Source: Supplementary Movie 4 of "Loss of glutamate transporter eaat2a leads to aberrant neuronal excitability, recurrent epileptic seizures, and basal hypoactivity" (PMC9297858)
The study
The authors made zebrafish with a mutation in eaat2a, a glutamate transporter gene expressed mainly in astroglia, and compare neuronal and astroglial activity in homozygous mutant larvae with that in their heterozygous and wild-type siblings.

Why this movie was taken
It is an example from a heterozygous (eaat2a+/−) larva, used as a sibling control for the homozygous mutants. The larva is 5 days post fertilization, paralysed with α-bungarotoxin and embedded in agarose. It expresses the calcium sensor GCaMP6s under the glial promoter gfap (Tg(gfap:Gal4)nw7;Tg(UAS:GCaMP6s)); grey level is GCaMP6s fluorescence, brighter when calcium rises. It is a single-plane two-photon recording of the forebrain and midbrain, where the paper analyses glial cells along the ventricular zones. It appears to belong to the recordings without light stimuli, though the caption does not say so. One panel; the clock at top left runs from 0 to about 4 min 27 s, about 4.1 s per frame; playback is 8.22 times real time. No scale bar is visible.

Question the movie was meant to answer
What calcium activity, if any, do glial cells in this larva show over time, and where?

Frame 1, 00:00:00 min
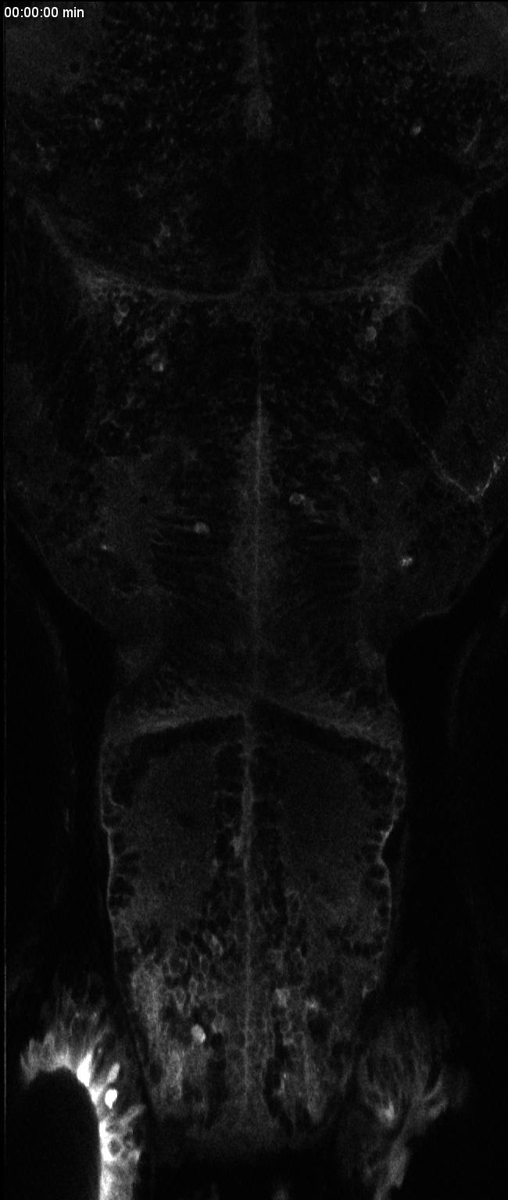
Radial astroglia along the midline of this forebrain and midbrain are mostly dim in the first frame, which suggests modest resting calcium, though one frame cannot separate calcium from GCaMP6s expression level. The nose lies at the bottom: paired olfactory pits flank the olfactory bulbs and telencephalon, with diencephalon and midbrain behind. Fine processes fan out from the midline and along the border behind the telencephalon, where they probably contact neurons, vessels and the brain surface. In other work with this Gal4 line, labelled cells along the midline ventricles were glia only, but labelling elsewhere overlapped more with neurons [PMC6707163]. The honeycomb in the front of the forebrain could therefore be glial membrane around unlabelled cell bodies or the cytoplasm of labelled cells.

Glia of this kind clear synaptic glutamate through transporters such as Eaat2a and buffer potassium, and in other work their calcium rises with transmitter signals and neuronal activity. This heterozygote keeps one intact eaat2a copy, so it tests what sibling glia do when clearance is presumably adequate. Paralysis removes movement but not brain activity.

A few isolated cells stand out, including a rounded one in the anterior forebrain, and may be active or simply express more sensor. Cells around one olfactory pit are brightest; they lie outside the brain, and the weaker opposite pit may reflect lower calcium, a tilted plane or patchy expression. No widespread synchronous glial signal is evident yet.

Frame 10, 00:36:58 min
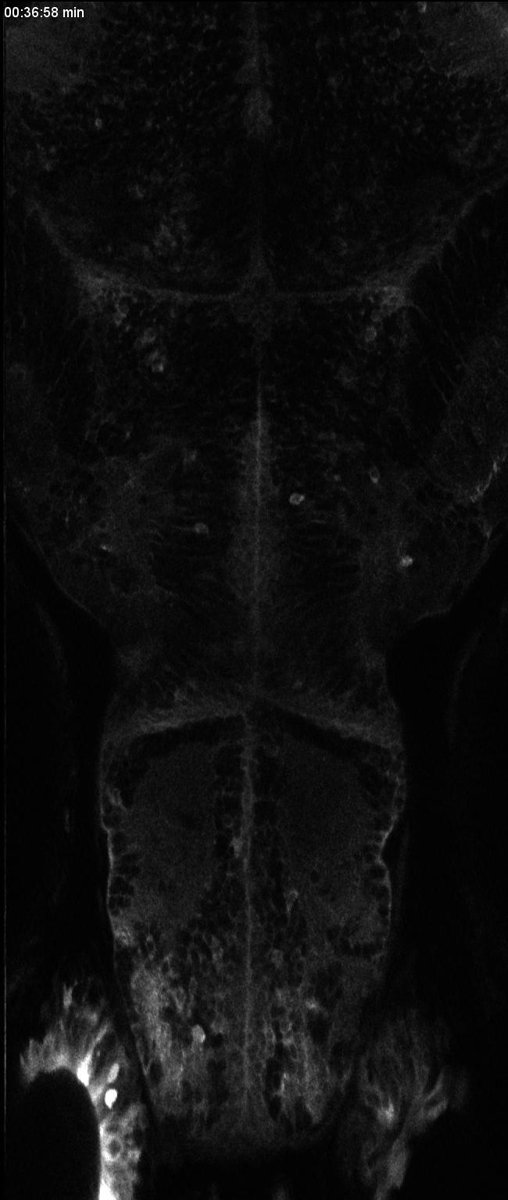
The midbrain and diencephalon show a brief, broad rise on both sides, while the midline ventricular glia stay close to baseline. Signal away from the midline climbs from about 12 s, peaks at 16 to 21 s some 30 to 60% above its start, and falls back by about 33 s; the rear lateral midbrain peaks a few seconds later. Background outside the brain is flat, so this is probably calcium in scattered cells and fine processes. In this line such cells may be neurons as well as glia, and the still midline argues against a wave through the ventricular glia.

Individual cells also keep their own schedules. In the anterior forebrain, one cell beside the midline lights up as a ring within about 8 s and fades over the next 8 to 16 s. Its dark centre suggests cytosolic GCaMP6s excluded from the nucleus, so some honeycomb rings are labelled cells. A cluster at the lateral telencephalic edge rises by about 16 s and one diencephalic cell by about 21 s. The lateral olfactory bulb brightens in a single step at about 21 s, perhaps in fine processes responding to synaptic input, and fades only slowly. Cells lining the bright olfactory pit peak at about 12 to 16 s and begin to dim.

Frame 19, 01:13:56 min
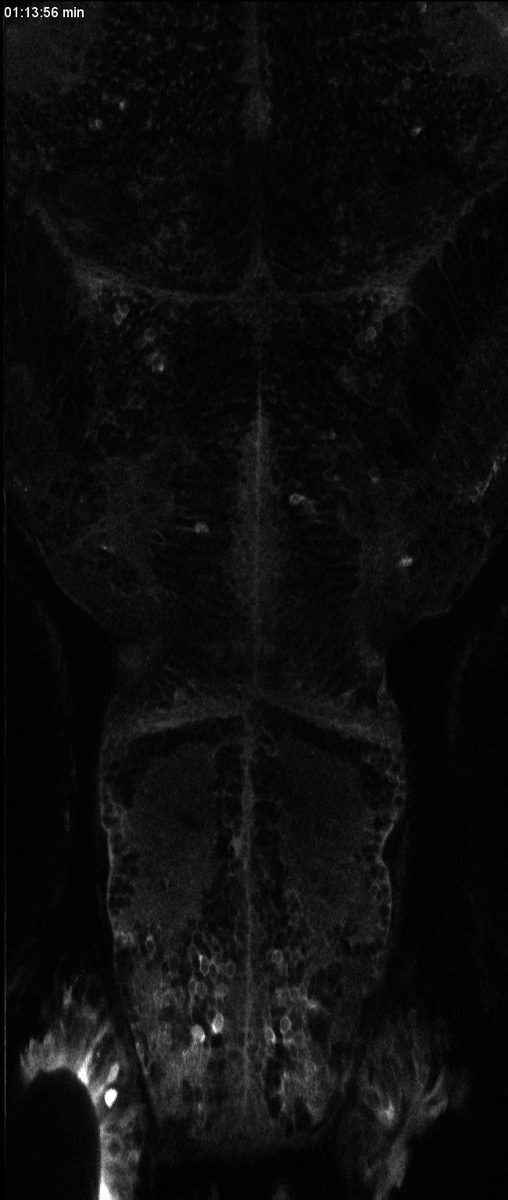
The midline glia still show no rise, and no wave spreads from the ventricular zone, while the signal in the anterior forebrain moves to a new set of cells. By about 57 s, ring-shaped cells on both sides of the midline stand out, and several stay bright for more than 15 s. One near the midline nearly doubles between about 53 and 57 s and then weakens over the next 16 s, while its neighbours hold position, so this is probably a calcium rise.

Olfactory tissue is meanwhile recovering. The lateral olfactory bulb dims by about a third after about 41 s, and cells along the brain-facing wall of the bright pit lose nearly 40% of their signal between 37 and 74 s. Because the midline keeps its brightness, bleaching is an unlikely cause; calcium is probably being cleared slowly after an earlier rise. The second pit stays dim and steady.

Some slow drift in depth probably contributes to gradual changes in fine processes and cell bodies, since sideways movement is negligible. It is a poor explanation for single cells that change within one or two frames. Dark nuclei again suggest labelled cytoplasm, without showing whether the cells are glia, progenitors or young neurons.

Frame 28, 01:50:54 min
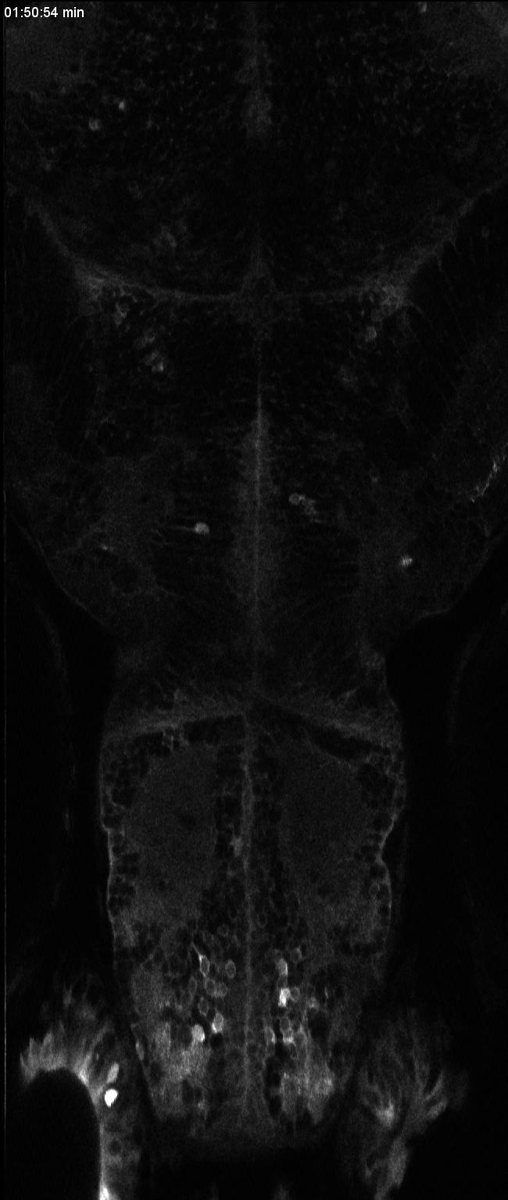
The telencephalon and both olfactory bulbs become active together at the end of this interval, while the midline ventricular glia barely change. Diffuse signal across both telencephalic lobes starts to rise at about 1 min 47 s and by 1 min 51 s is some 60 to 75% above its level 12 s earlier. Rows of cells behind and beside the diffuse zones light up with it, as outlines around dark centres. Tissue position is unchanged and the diencephalon does not follow, so this is probably a shared calcium rise in fine processes and labelled cells. The midline rises by less than 10%.

The front of one bulb joins at 1 min 47 s, and the opposite bulb, including its lateral part, is clearly brighter 4 s later. Olfactory input could recruit bulb and telencephalon, but the labelled pit cells show no rise: the first pit has kept dimming, its brain-facing wall down to about a third of its early peak.

Earlier, one or two touching cells beside the midline double in brightness between about 1 min 26 s and 1 min 30 s and stay bright for at least 20 s, which suggests repeated firing or prolonged calcium release. A cell just behind them climbs from about 1 min 35 s, peaks near 1 min 43 s and is fading by the end.

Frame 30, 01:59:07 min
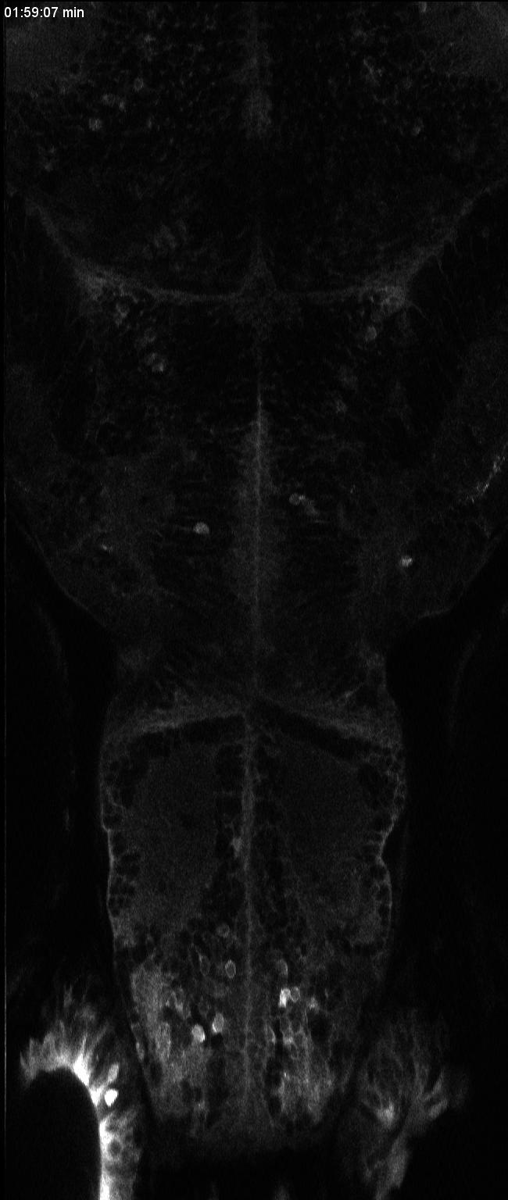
Cells lining one olfactory pit undergo a strong calcium rise, while the opposite pit does not change. Their signal makes about half of its rise by 1 min 55 s and most of the rest in the next 4 s, along the pit rim and down the wall facing the brain. Pit cell shapes stay in place, which makes drift unlikely. They could be sensory neurons or supporting cells carrying the sensor.

In the bulb on the same side, diffuse signal shifts from the medial front part toward the lateral rear part. That lateral signal had already begun to climb at 1 min 51 s, one frame before the pit, and peaks at 1 min 55 s while the pit is still rising. Shared olfactory drive could link the two, but this is not a simple relay from the labelled pit cells to the bulb. The opposite bulb weakens.

The telencephalic rise ends: diffuse signal on both sides falls most of the way back by 1 min 59 s and the cell outlines at its back fade with it. A transient of 10 to 15 s that reverses on both sides together fits calcium better than drift. A spindle-shaped cell with a process and several ring-shaped neighbours fade over 8 s, while the bright pair across the midline persists. Ventricular glia remain near baseline.

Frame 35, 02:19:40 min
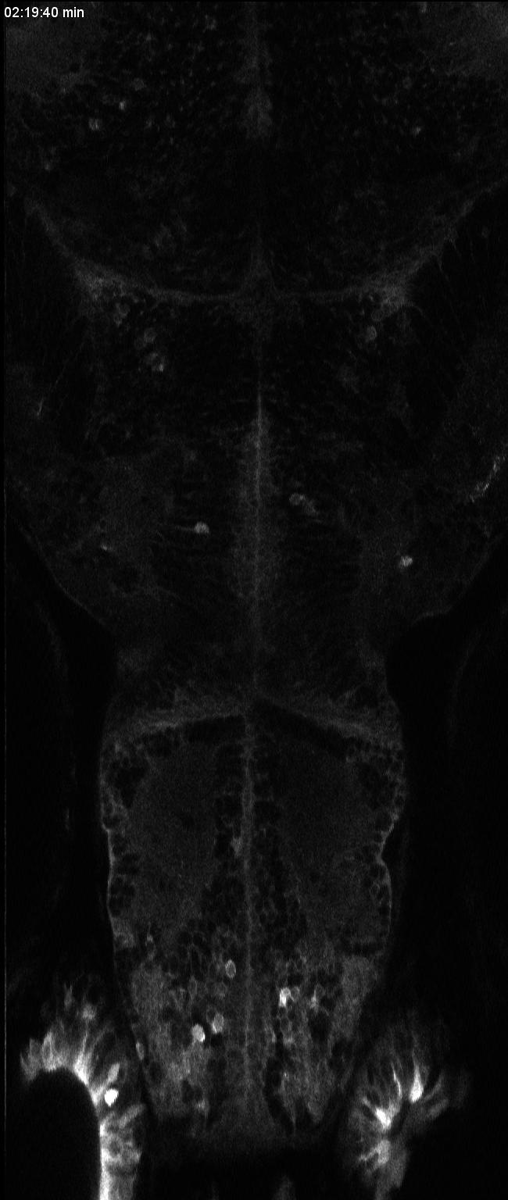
The second olfactory pit now joins about 20 to 25 s after the first: some of its elongated lining cells surge between about 2 min 16 s and 2 min 20 s with their positions unchanged, so this is probably a calcium rise. Only about a quarter of the labelled lining is involved so far. The first pit stays bright, its rim easing slowly from its peak while its brain-facing wall peaks later, at about 2 min 11 s, and its outer cells hold.

The olfactory bulb beside the second pit resembles the earlier pattern. Its front medial signal weakens, while a lateral rear territory begins to strengthen by about 2 min 7 s. Some 40% of that rise comes before the pit flares, but the largest step falls in the same 4 s frame as the flare. The labelled pit cells therefore seem not to start the bulb signal, although a common trigger could drive both; they may be supporting cells responding to unlabelled sensory neurons, though that is a guess.

The bright pair beside the midline persists. Across the midline, the spindle-shaped cell stays dim while a ring-shaped cell closer to the midline slowly strengthens. Midline ventricular glia stay near baseline, so activity remains concentrated in the olfactory system, without a glial wave.

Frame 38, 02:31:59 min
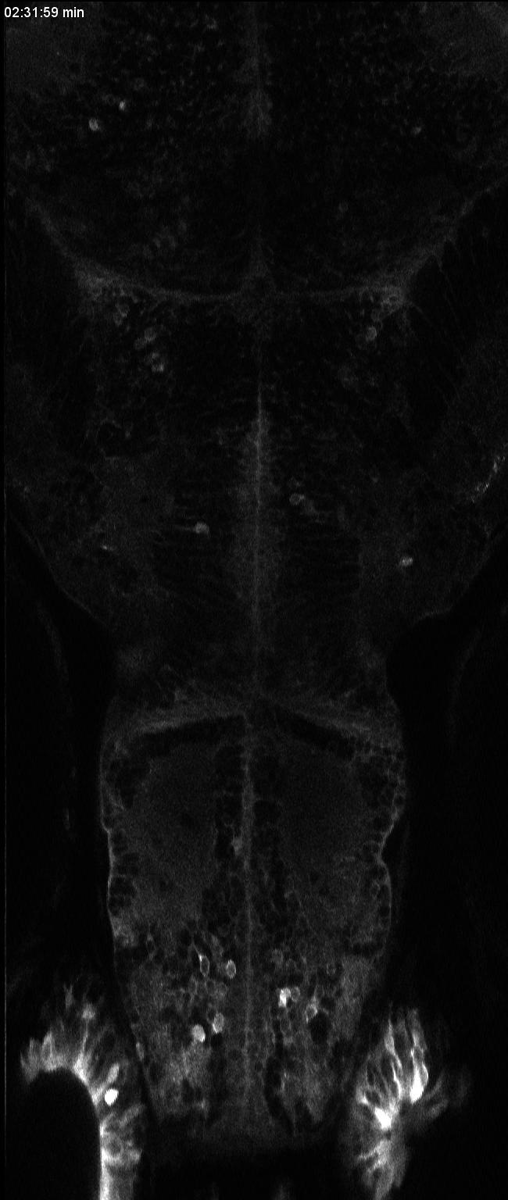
Calcium in the second olfactory pit keeps building, spreading from the few cells that flared first, about a quarter of the labelled lining, to more than half of it within about 8 s and still climbing at the end. Bright sheets now run along much of the epithelium around dark oval profiles. This fits supporting cells wrapped around unlabelled sensory neurons and strengthens that earlier guess, though labelled cytoplasm around dark nuclei could look similar. The first pit declines slightly.

The bulb beside the first pit partly reverses its earlier shift: its lateral rear territory dims while a front medial patch is a little brighter. The opposite lateral territory stays active, so the two bulbs are no longer in step.

The spindle-shaped cell doubles in brightness at about 2 min 32 s, and dark-centred cells just in front of it begin to rise in the same frame. Across the midline, a cell with a bright process lateral to the bright pair strengthens gradually from about 2 min 20 s. The ring-shaped cell beside the spindle holds the high level it had built up slowly. Bright neighbours keep their positions, favouring calcium rises over drift. Midline ventricular glia remain near baseline.

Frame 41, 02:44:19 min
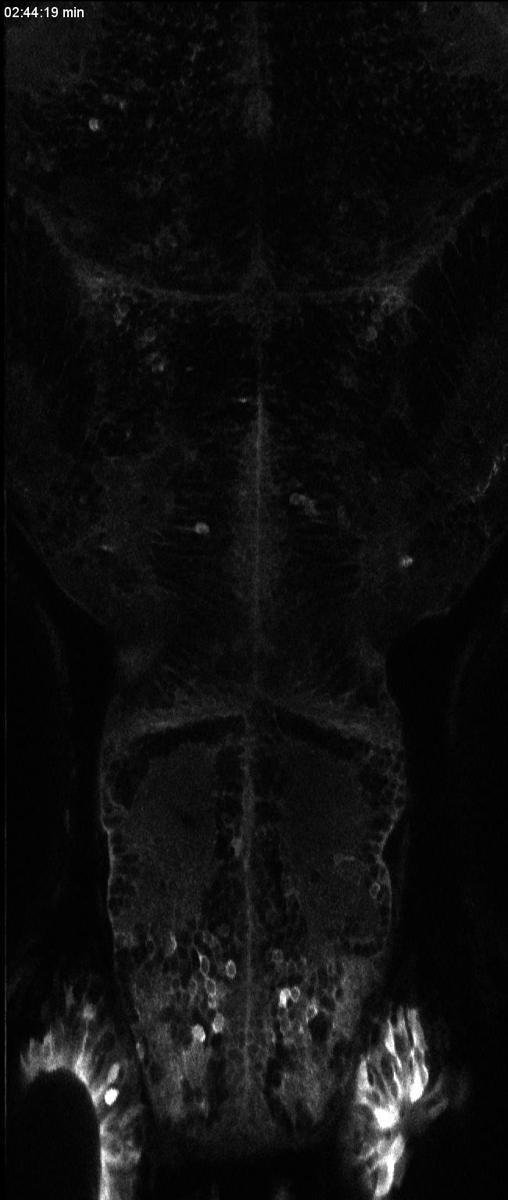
A small group of cells in the olfactory bulb is probably recruited together, and the second pit's calcium rise is still growing. In front of the spindle-shaped cell, a short chain of dark-centred cells that began to rise with it at about 2 min 32 s keeps brightening until about 2 min 40 s and links it to a cell that was already bright. Because they start within one 4 s frame, no order can be read from cell to cell; coupling and shared input are both possible. Another cell at the rear of the same bulb doubles between about 2 min 32 s and 2 min 40 s.

At the opposite lateral edge of the telencephalon, a ring-shaped cell that was already visible brightens by nearly half over about 12 s without moving, and a fine process near it stays slightly raised. The brain edge beside it changes by only about 10%, so a local calcium rise is likelier than the cell entering the plane.

In the second pit, signal strengthens along the wall facing the brain and toward the front by about 2 min 40 s. The dark oval profiles persist, still consistent with supporting cells around unlabelled neurons. The adjacent bulb's lateral territory strengthens again at the end, while the opposite bulb's front medial patch becomes less distinct. Ventricular glia remain near baseline.

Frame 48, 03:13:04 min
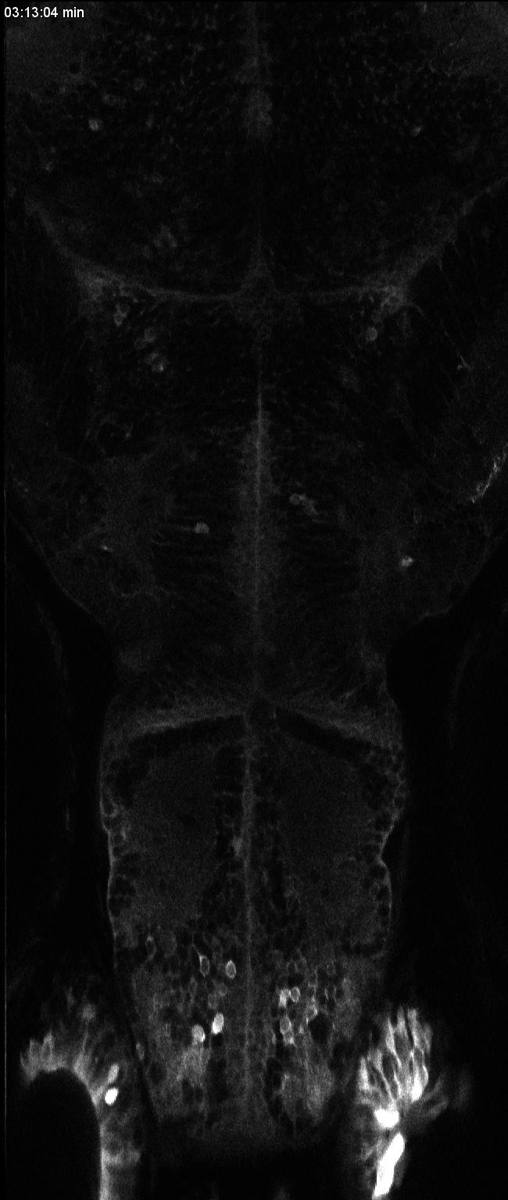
The second olfactory pit reaches its peak at about 2 min 57 s, some 37 s after its surge began, and then starts a slow decline, while the midline ventricular glia again stay near baseline. Strong signal concentrates in an elongated front group while nearby labelled cells dim faster, so the lining no longer responds uniformly. The first pit has fallen close to its level before its surge. The lateral rear territory beside the second pit peaks at about 2 min 48 s and eases over the next 25 s, perhaps as local synaptic drive wanes.

The olfactory bulbs also exchange one small set of active cells for another. The short chain in front of the spindle-shaped cell fades by about 3 min, but the cell at its front end strengthens in steps and by 3 min 9 s is so bright that its dark nucleus is hard to see. Its rounded neighbour holds position and brightness, favouring a sustained calcium rise and separate control over a signal passed along the chain. Across the midline, a cell in front of the bright pair joins by about 2 min 48 s and persists.

The ring-shaped cell at the lateral telencephalon fades over about 25 s while the brain edge beside it keeps its brightness, which favours recovery from a local calcium rise.

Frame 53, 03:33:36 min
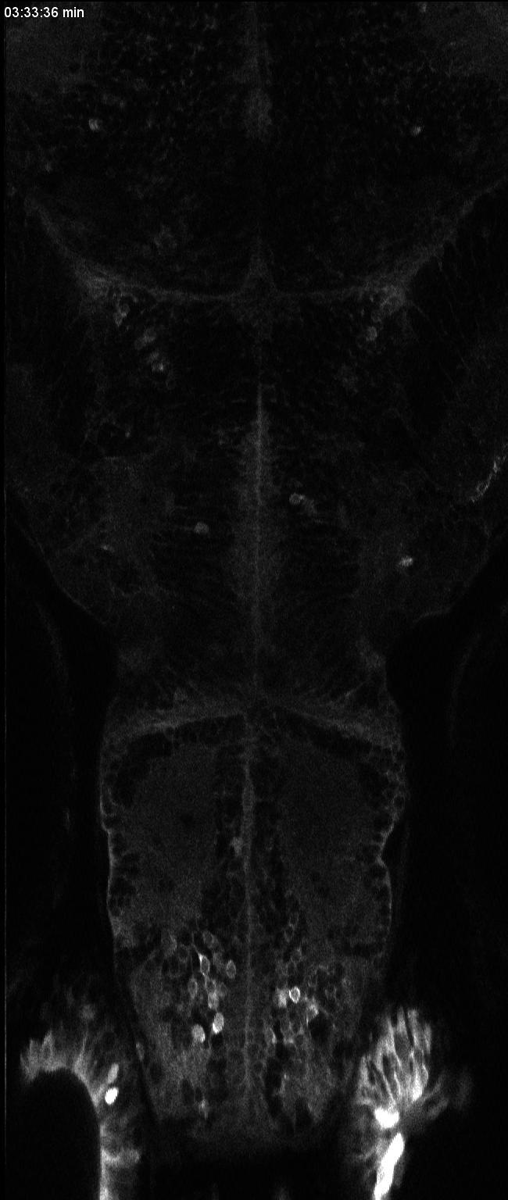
The front parts of the olfactory bulbs lose diffuse activity while individual cells keep their own schedules. The front medial patch beside the first pit fades from about 3 min 17 s to 3 min 29 s, and a similar front patch in the other bulb weakens too, probably as synaptic drive wanes. At about 3 min 21 s two cells on one side jump in the same frame: the lateral member of the bright pair, which stays bright, and a cell close to the midline, in a second transient that is already fading by the end. The medial member of the pair does not follow, which argues against strong coupling even between touching cells. The cell in front of the pair fades over the same period.

Across the midline, the spindle-shaped cell and process strengthen after about 3 min 25 s, and part of the chain in front of it reappears. The medial ring-shaped cell and the front cell decline. By 3 min 34 s the lateral rear territory beside the first pit begins to recover, and diffuse signal in both telencephalic lobes rises slightly together; cell outlines at the back of the telencephalon probably sharpen for that reason more than from drift.

The second pit's rear lining dims slightly, perhaps recovering, while its front group stays bright. Ventricular glia remain near baseline.

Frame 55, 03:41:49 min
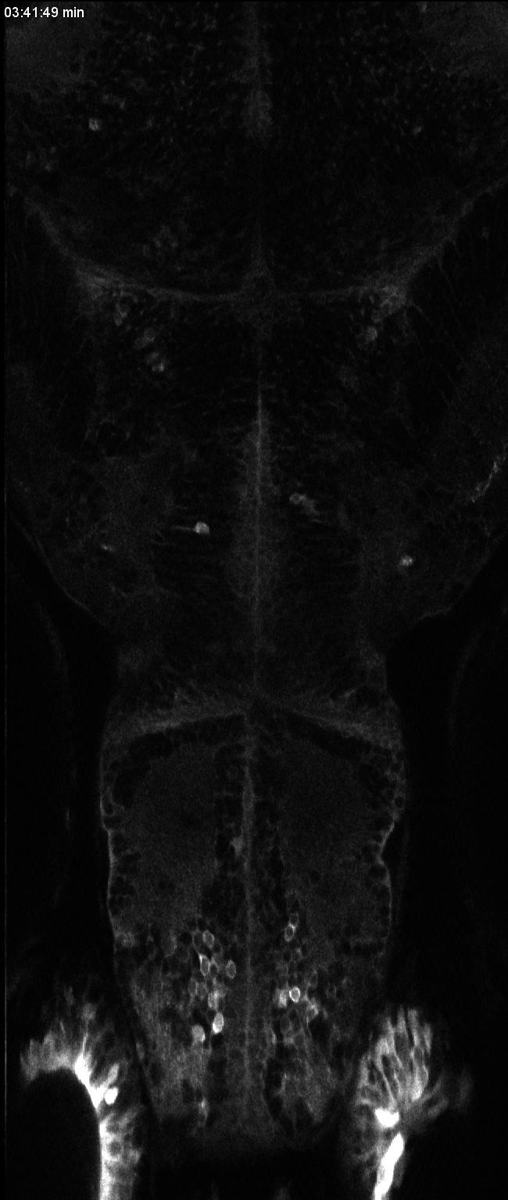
Cells lining the first olfactory pit undergo a second strong calcium rise, about 1 min 45 s after their first surge. The rise begins along the rim and the wall facing the brain by about 3 min 38 s and strengthens over the next 4 s. Cell shapes stay put, and the second pit only continues its slow decline, so this looks like a local, repeatable response, perhaps to renewed sensory activity or internal calcium release.

The adjacent bulb again gains signal in its lateral rear part: it is about a third brighter at 3 min 38 s than at 3 min 29 s, and had begun to climb by 3 min 34 s, one frame before the pit. The change is weaker than at the first surge, and the front medial part persists. The opposite lateral territory dims. Two surges with the same order hint that a common drive reaches bulb and pit on that side, with the bulb leading slightly, but two cases cannot settle it.

Behind the bright pair, two adjoining ring-shaped cells strengthen in steps, the front one far more, as does a diencephalic cell with a lateral process that doubles while its surroundings hold. Midline ventricular glia remain near baseline, with no spreading wave.

